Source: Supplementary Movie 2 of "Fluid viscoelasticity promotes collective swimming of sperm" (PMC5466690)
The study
The authors put bull (Bos taurus) sperm into fluids with different physical properties in a shallow microfluidic chamber, and compare how the cells move and how they are oriented relative to one another. The fluids are a low-viscosity standard medium, a viscous Newtonian (non-elastic) fluid and a viscoelastic polymer solution.

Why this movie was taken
It shows the viscous Newtonian condition, 3% polyvinylpyrrolidone (PVP, 360 kDa) in standard medium, about 36 times as viscous as the medium alone. Sperm were seeded at one end of a 120 µm deep chamber and filmed near a flat PDMS surface at 38.5 °C. Single panel, phase contrast, 10X objective, no fluorescent marker. The paddle-shaped head (about 10 × 5 × 1 µm) looks black when seen broad side and bright when seen edge-on; the single flagellum is 50–60 µm long. There is no printed clock or scale bar. The paper's frame rates are 17.8–19.55 or 180–190 per second; which applies here is not stated.

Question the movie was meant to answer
How do sperm move in a viscous, non-elastic fluid, and how are their positions and swimming directions related to those of their neighbours?

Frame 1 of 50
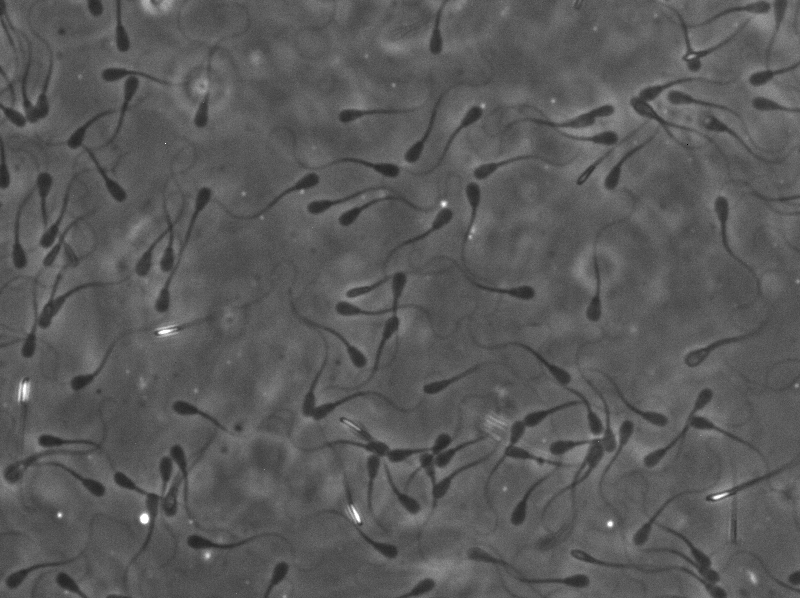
Each bull sperm is a self-propelled cell. Its flat head carries the packaged DNA, the mitochondria of the midpiece help supply ATP, and dynein motors slide the axoneme's microtubules against one another to send bends down the flagellum. At this scale inertia is negligible, so the cell advances only while those bends push against viscous drag. Sperm are known to gather near walls, where hydrodynamics and steric contact hold them. PVP raises that drag without storing elastic energy, so the experiment asks whether viscosity alone can make neighbours group and align, as the elasticity of mucus-like fluids might.

The population here is crowded but shows no common heading: heads point in many directions, and even close neighbours often face opposite ways or cross. Most heads are dark, so they lie broad side to the viewer, probably flat along the surface; only a few are bright and edge-on, tilted or perhaps caught rolling. Many flagella hold smooth, open curves, with the part nearest the head fairly straight and the bending stronger farther back, as expected when viscous load resists the beat. Several heads meet in knots, but their tails splay apart, so these could be chance encounters, collisions or sticking. One frame cannot show which cells are swimming.

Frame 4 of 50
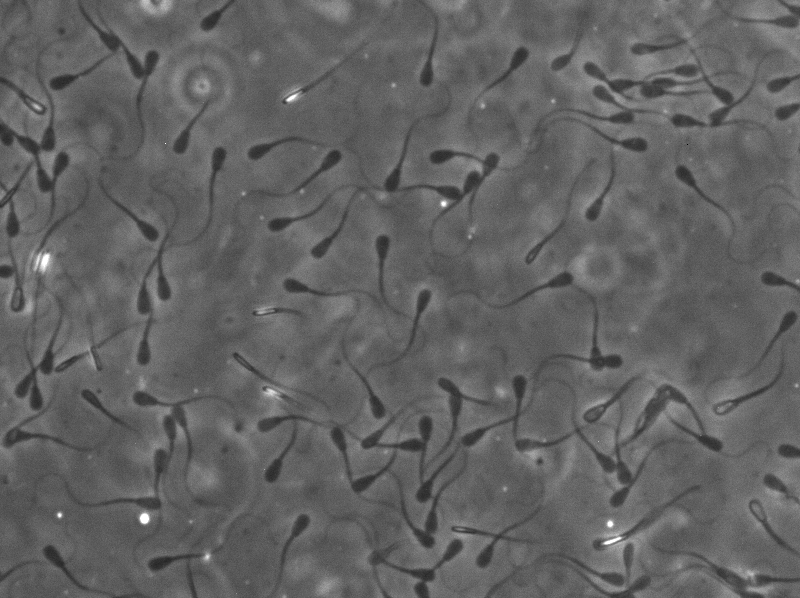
The sperm are vigorously motile in the viscous fluid: nearly every cell I can follow advances head first while its flagellum changes shape, whereas the scattered bright specks stay put, so this is self-propulsion rather than flow. A typical cell gains one to two head lengths (10–20 µm) over the interval. Neither stated frame rate fits comfortably: the slower would put typical cells near 100 µm/s and the fast one near 1 mm/s. A separate close-up of one sperm in this fluid advances about 50 µm/s with a beat near 12 Hz, if filmed at the fast rate. That suggests these frames are roughly 0.12 s apart, with frames left out.

Some cells also turn about their long axis. One head in the right half goes from broad to brightly edge-on and back, and another swimming left does so more briefly. Probably the beat is partly three-dimensional, so rolling continues in PVP.

Neighbours mostly pass through one another's paths. The lower central knot rearranges as heads separate while new contacts form, favouring crossings over lasting adhesion. A few pairs swim side by side, but other cells head elsewhere, so there is no collective direction.

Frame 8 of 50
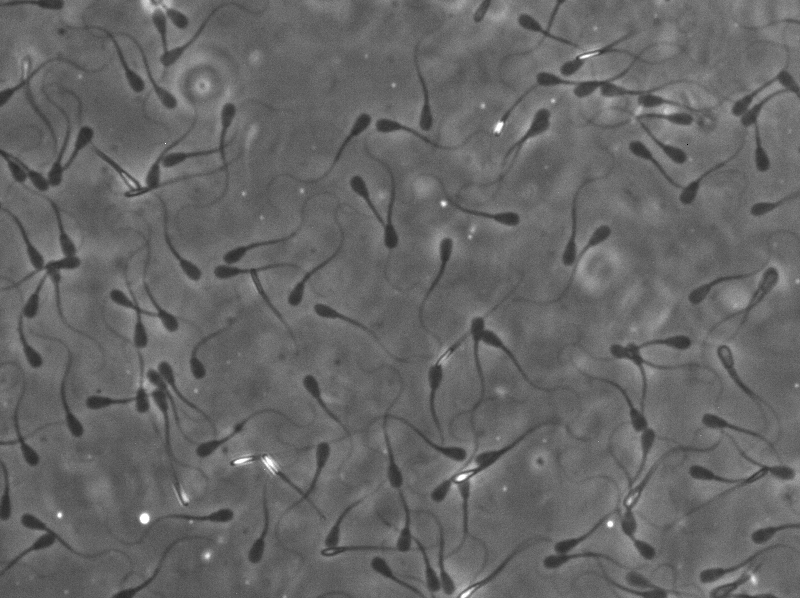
Viscous drag has not locked neighbours together: the sperm meet, cross and part while keeping their own headings. Right of centre, two cells whose heads overlapped at the start swim apart almost at right angles, each gaining about three head lengths without turning to follow the other. The knot beside the fixed bright particle persists, but its members change, as a crossing point would. Near the upper edge, a crowded row shares a rough axis, yet its cells swim both ways, so it is no polar group.

Speed varies with posture. Two cells with outlined or bright, tilted heads look much the same for several frames and cover about 1.5 head lengths per frame, clearly more than many broad-side neighbours. At about 0.12 s between frames that is roughly 125 µm/s. The constant look could mean slow roll, but the frames are too sparse to exclude a whole turn between them. Perhaps these cells swim slightly off the wall, where drag is lower.

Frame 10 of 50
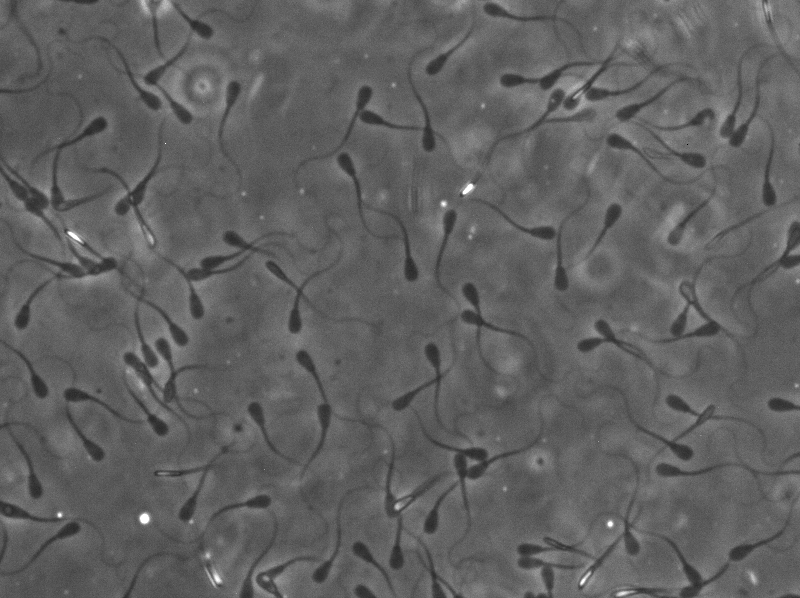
The sperm swim as individuals, and this interval shows how transient groups arise. Three cells on different headings converge right of centre, one moving toward the lower left, one to the right and one with a tilted, outlined head toward the upper left, so their heads now form a triangle. The rightward one is a cell that has just parted from a neighbour at nearly a right angle, so it leaves one encounter and enters another within a few frames. Chance crossing explains this better than attraction. Meanwhile two cells that overlapped near the centre part, one going up, the other left. The upper row still contains cells swimming both ways.

One cell strengthens the link between roll and speed. Its head goes from bright edge-on to broad and blurred, then edge-on again, on a nearly straight path, consistent with at least a half turn. It gains almost three head lengths, against about one and a half for the rightward cell. The blur suggests it is off the focal plane, probably above the surface, where wall drag is weaker. Its flagellar beat probably has an out-of-plane component that drives the roll.

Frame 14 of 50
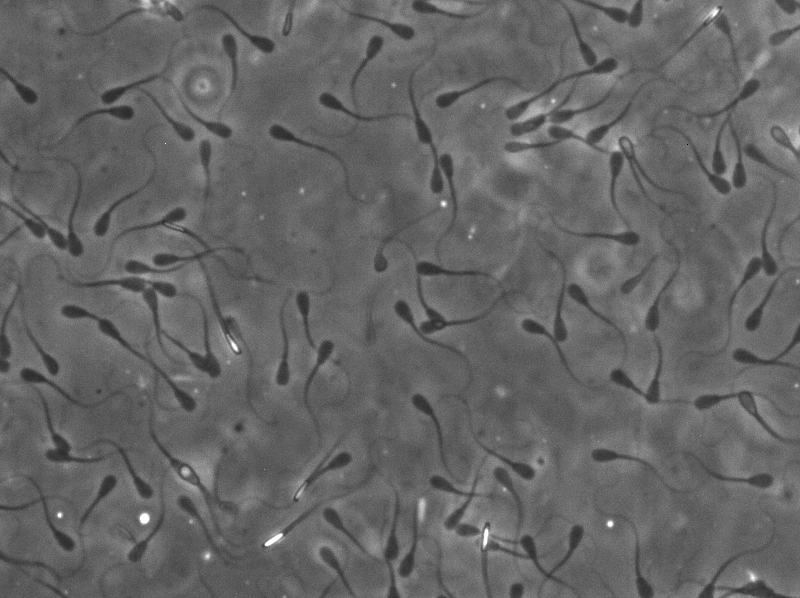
The triangle has come apart, so it was a chance crossing and not a bound cluster. The tilted, outlined cell continues almost straight toward the upper left, and the lower-left cell heads away downward. The rightward cell curves steadily upward, so my claim that all three keep their course holds only for the moment of crossing. A slightly asymmetric flagellar beat probably steers it.

On its way, the outlined cell's head overlaps that of a cell swimming the opposite way, and both emerge undeflected. They probably passed at different heights, as expected if tilted cells swim off the wall. The outlined cell covers six to seven head lengths, against about two for the broad-side cell it is now overtaking, so their side-by-side position need not be a bond.

In contrast, two cells at the upper right stay close and parallel throughout. Matched speed and heading could explain this, although hydrodynamic coupling remains possible. The population still shares no direction.

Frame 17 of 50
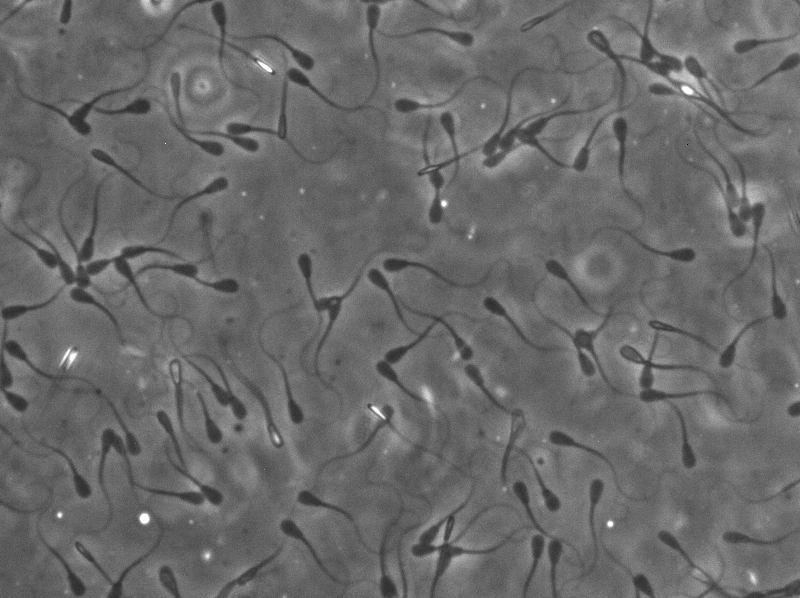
The sperm still behave as independent swimmers, and the overtaking case settles one question: the outlined, tilted cell leaves its broad-side neighbour, covering over four head lengths against about one and a half, so their side-by-side position was no bond.

Local alignment does occur. The parallel pair at the upper right is still together, and a third cell swims with them at about the same pace and on a similar downward course, so all three lead with closely packed heads. Matched speeds and steric contact could explain this without elasticity. A sperm swimming the opposite way has just met them. The upper row, which I described as swimming both ways, now points mostly down and leftward. In contrast, the left-hand knot forms where cells on opposing courses run together.

Near the centre, one sperm goes from blurred to bright edge-on, then broad and in focus, while advancing about three head lengths. It is probably rolling as it approaches the wall.

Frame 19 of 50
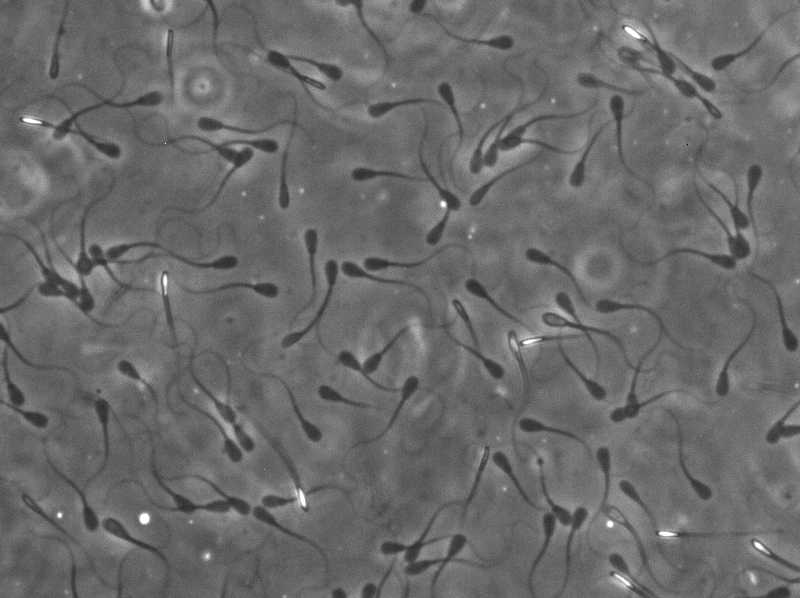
Neighbours line up along a shared axis more readily than they adopt a shared direction. Six sperm crowded at the upper right now lie along one diagonal, but their tails show some heading up and left and others down and right, so this is probably a chance encounter of opposing streams. Near the upper centre, by contrast, several cells fan out with their heads mostly down and leftward, so small groups with a similar heading do occur.

The downward trio at the far right survives its head-on meeting: the opposing cell has slipped past and swims on upward, while a rightward swimmer now runs into the group's front. Side-by-side travel therefore tolerates collisions, but contact still explains it as well as coupling does.

Rolling continues with fast advance. In the lower left half, one cell's head goes from outlined to broad to edge-on while gaining about three head lengths. A blurred, tilted cell near the centre gains a similar distance upward, against one to one and a half for broad-side neighbours, again probably because it swims off the wall.

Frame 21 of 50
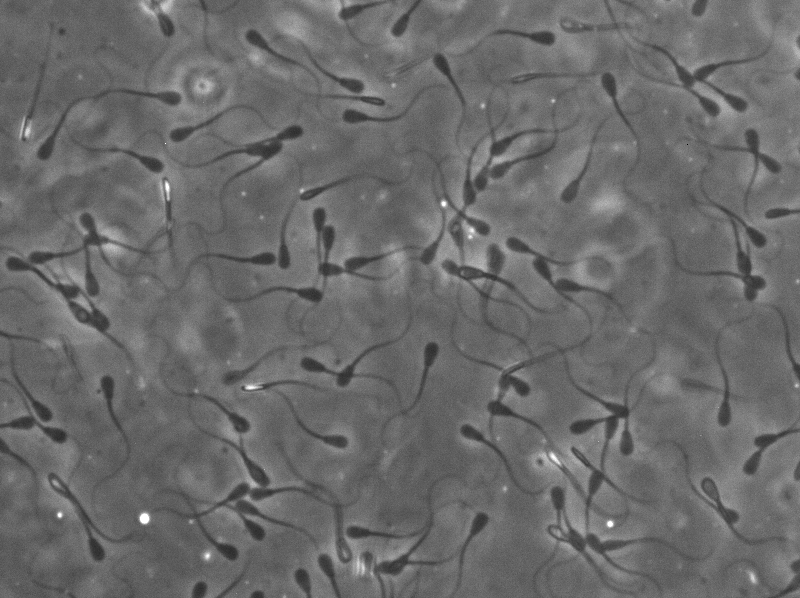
The opposing streams at the upper right have separated, supporting the chance-encounter reading. Tilted cells have moved off up and left, while three broad-side cells continue down and right, gaining about one head length each and staying close together. Encounters between opposite headings therefore break up quickly, whereas cells with similar headings and speeds stay near one another longer, even without elastic forces.

Small parallel groups also cross. Left of centre, two upward swimmers draw closer side by side as a pair heading left runs into their tails, and neither pair turns to follow the other. The downward trio at the far right remains crowded at the front, although one member now angles away.

Near the centre, an outlined cell heading left and a tilted one heading up overlap and emerge without obvious deflection, each gaining three to four head lengths. The upward cell turns broad and blurred, so it is probably rolling above the surface. Crossing at different heights would explain the clean pass.

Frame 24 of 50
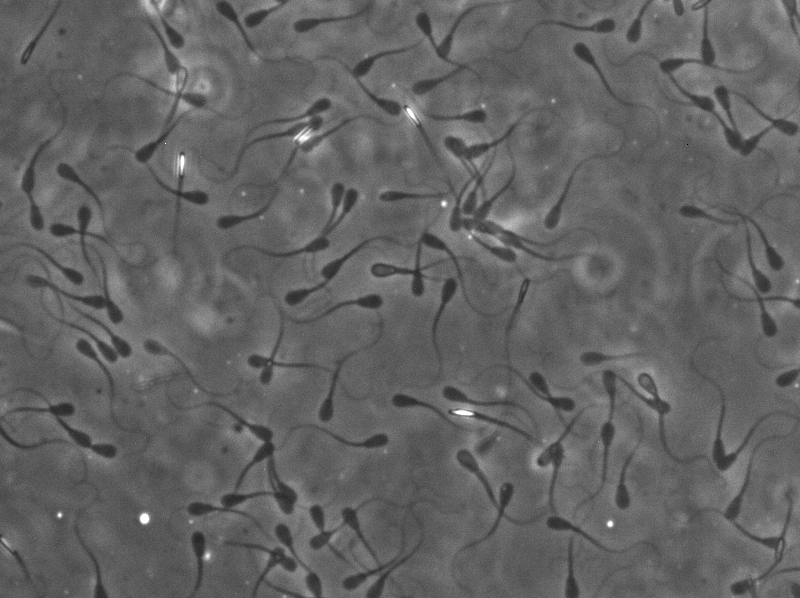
The sperm again show two fates for close neighbours: cells matched in heading and speed stay together, while unmatched cells separate. The upward pair left of centre is now level and parallel, because the trailing cell gained about two head lengths and its partner about one and a half. The leftward pair has left their tails, still on course. At the far right the downward trio loosens as its leader pulls ahead, which argues against firm attachment.

Beside the fixed particle, three downward cells meet several broad-side sperm swimming up and left, while a down-right swimmer passes through. This crowd has formed from converging streams, with no shared direction.

Two upward tilted cells cross it almost straight, covering five to six head lengths; one ends broad and dark, the other bright edge-on, consistent with rolling. Conversely, an outlined leftward swimmer slows from about one and a half head lengths per frame to less than one as it turns broad and sharp. It has probably settled against the wall, where drag is greater.

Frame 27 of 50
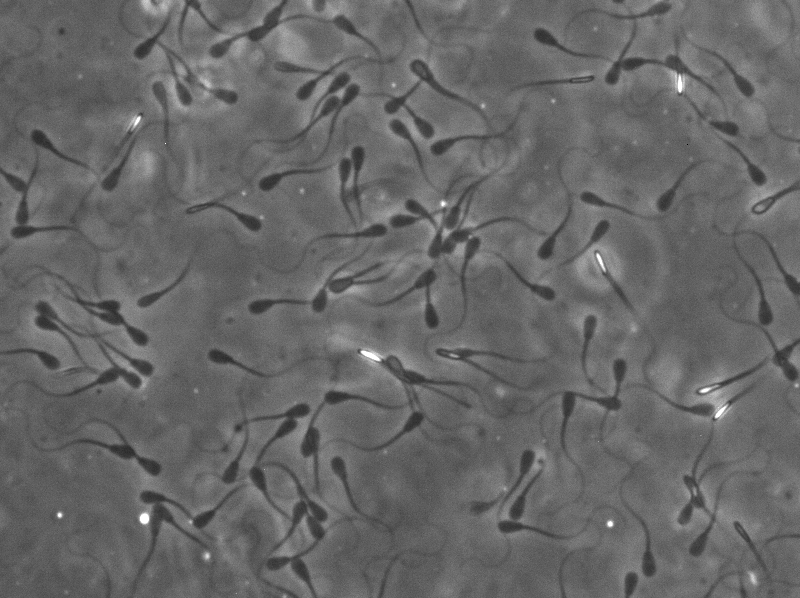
Similar heading brings sperm side by side here, while unequal speed limits how long they stay so. The upward pair left of centre is still together, but the right-hand cell now leads, gaining nearly two head lengths to its partner's one. Three sperm above them, pointing up and right, also slide past one another while staying parallel; a cell swimming the opposite way has already left. This sliding argues against rigid attachment, although weak contact or hydrodynamic coupling could still slow separation.

Below centre, two tilted cells heading up and left gain four to five head lengths and overtake a broad-side cell that gains about two. One goes from edge-on to outlined and back to edge-on, consistent with continued rolling.

At the left, opposing streams again share one diagonal. There, a blurred cell appears to catch a slower sperm on the same course and ends level with it, broad side. Overtaking could thus create temporary pairs without elasticity.

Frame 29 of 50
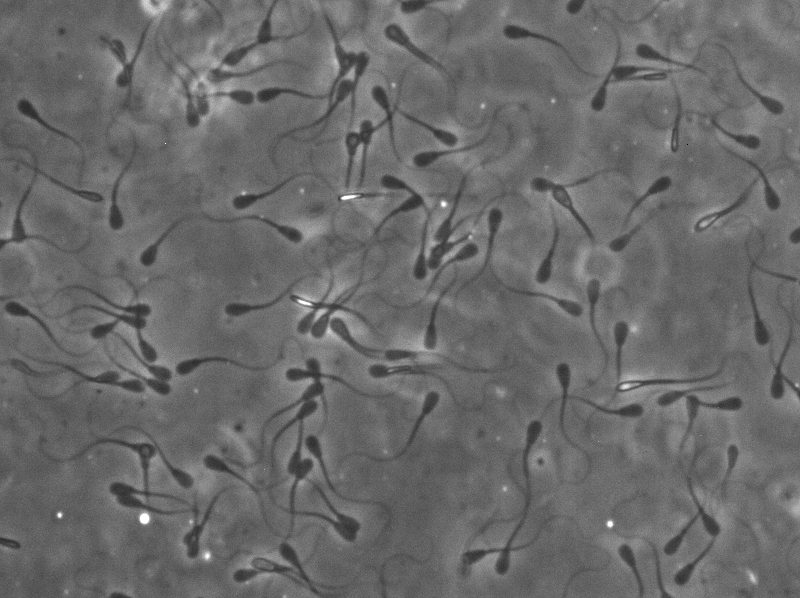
Close neighbours can also align by turning, not only by happening to share a course. Left of centre, a partly outlined sperm that pointed left swings its head downward as it turns broad side, and now swims almost parallel to a slower downward cell. It gains nearly two head lengths to that cell's one, so it has drawn level. Contact or hydrodynamic coupling could have rotated it, but an asymmetric beat or settling onto the wall could too.

A tilted cell heading up and left then crosses this new pair's heads with little deflection, going from edge-on to outlined and back to edge-on while gaining over three head lengths. Its companion is now broad side after a shorter advance, consistent with rolling nearer the wall.

The earlier upward pair stays together, each gaining about one head length. At the left, by contrast, most of the opposing stream has left, while the rightward cells remain packed. Alignment is still local and the population has no common heading.

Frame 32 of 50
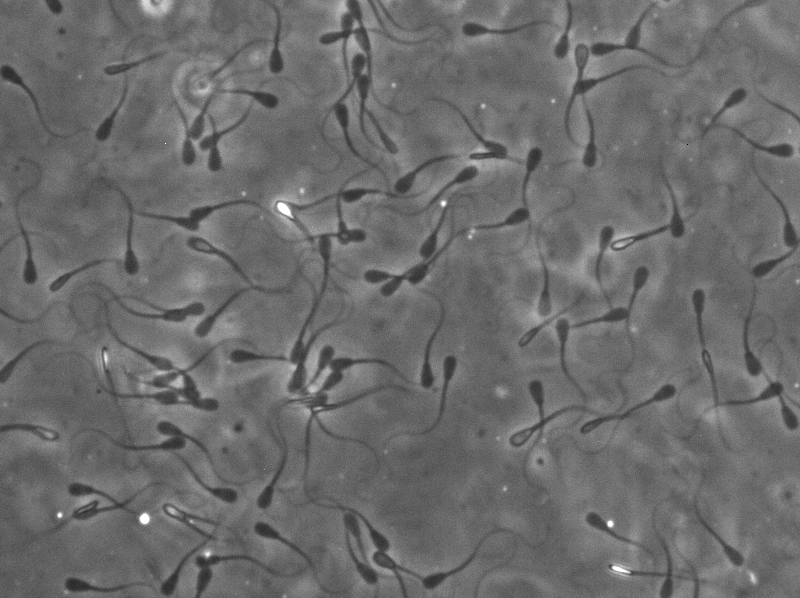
The alignment formed by the turning sperm survives, but its side-by-side position does not: left of centre, the two downward cells stay nearly parallel while the leader gains about two head lengths to the other's one, leaving them almost in tandem. A third sperm swims up through their heads, turning from edge-on to broad and covering about five head lengths, without scattering them. Such sliding and tolerance of a crossing again argue against firm adhesion; contact or hydrodynamic coupling could still hold the shared heading.

The companion of the crossing cell, broad side at the start, is soon outlined and blurred, then bright, and gains over five head lengths up and left. Its broad-side moment was therefore one phase of a continuing roll and not a lasting settlement on the wall.

At the left, the rightward sperm stay packed while advancing only one to two head lengths, so similar slow pace prolongs local grouping. Elsewhere headings remain mixed.

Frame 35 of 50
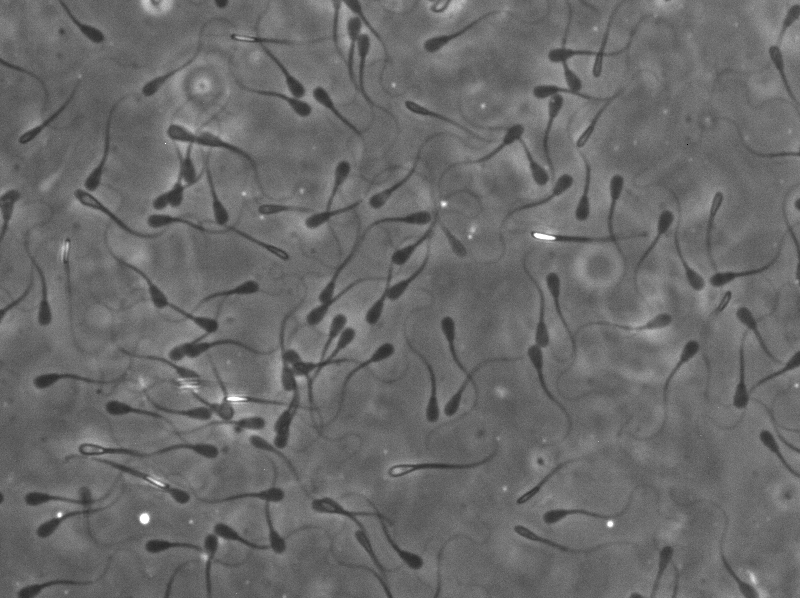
Sperm that share a course stay neighbours only while their headings and speeds keep matching. Left of centre, two rightward cells with overlapping heads end about two head lengths apart as one veers up and the other down, while just below, two leftward cells converge until their heads touch. The long-lived upward pair has come apart: its left-hand cell drops behind and veers up and left, ending nearly three head lengths from its old partner. That partner now swims almost level with a different upward cell, each gaining about one and a half head lengths. Such exchange of partners favours transient encounters over adhesion.

Rolling continues. An outlined leftward cell turns edge-on and then outlined again over about five head lengths, and an upward cell at the left goes from edge-on to tilted and back over a similar distance.

Posture alone does not set speed, however, so my link between broad-side heads and slow swimming was too general. A broad-side cell leaving the left-hand crowd gains about three head lengths while a broad-side neighbour also swimming left gains about one and a half. Differences in flagellar beat or height above the wall could explain this.

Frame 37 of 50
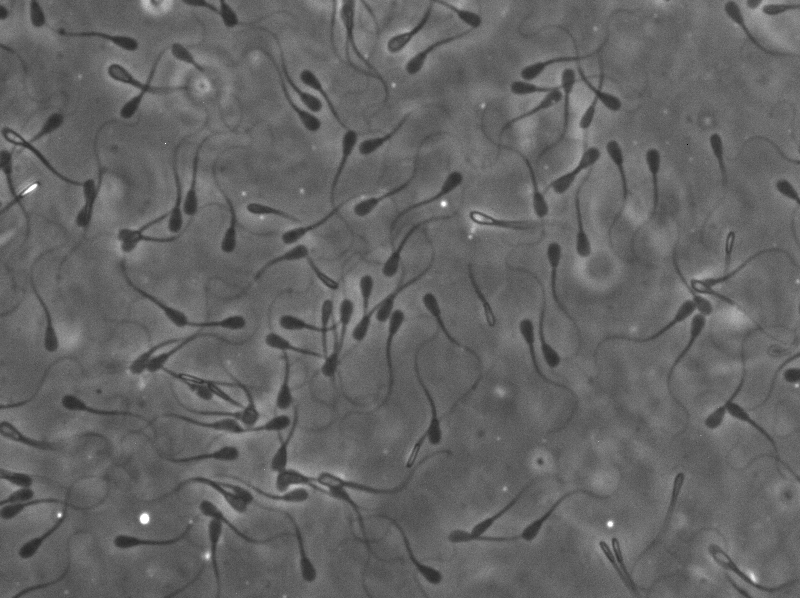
Pairs of sperm last here when pace and course match. The two leftward cells whose heads touched at the left remain in contact as each gains about two head lengths. Just above them, two rightward sperm travel in tandem, both gaining a little over one head length, while the cell that veered upward pulls farther away. Equal speeds and weak contact could explain this without elastic forces.

At the lower edge, two sperm enter side by side and their heads turn from broad to narrow and outlined together. Flagella or touching heads may be coupling their roll, but one turn could be coincidence.

Mismatched courses again produce crossings. At the right, rightward, upward and downward broad-side cells gain one to one and a half head lengths each and jam together with a leftward sperm, now outlined. An edge-on cell swims up past them, turning broad and edge-on again over about three head lengths, consistent with rolling. There is still no common heading.

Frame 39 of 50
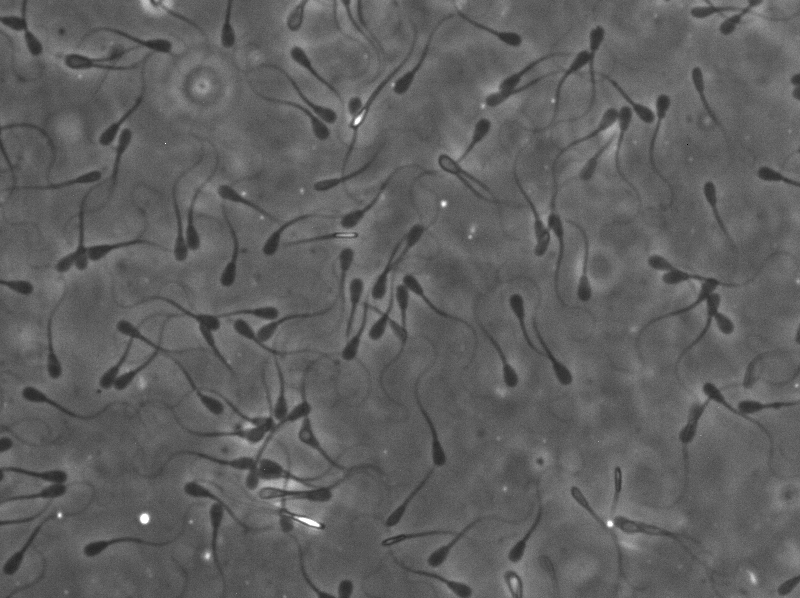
Side-by-side travel does not bind these sperm, although it can keep their rolling in step briefly. The two that entered together at the lower edge are both broad again as they straddle the fixed particle, so their heads have turned together from broad to narrow to broad. They then slip apart: each has gained two and a half to three head lengths, the gap grows to about two head lengths, and one ends partly broad while the other is narrow and outlined. Brief contact or hydrodynamic coupling could have held the phase while they were close, but similar roll rates from a common start would look the same. The particle could have helped separate them.

The jam at the right opens too. Two overlapping leftward cells slide out, and the downward cell moves on, while the rightward and upward cells still touch. The edge-on swimmer above them slows as it turns broad, consistent with roll bringing it nearer the wall.

Matched neighbours persist: at the left, the leftward pair stays close and the rightward tandem holds, each cell gaining about one and a half head lengths. Viscous drag thus permits alignment without enforcing it.

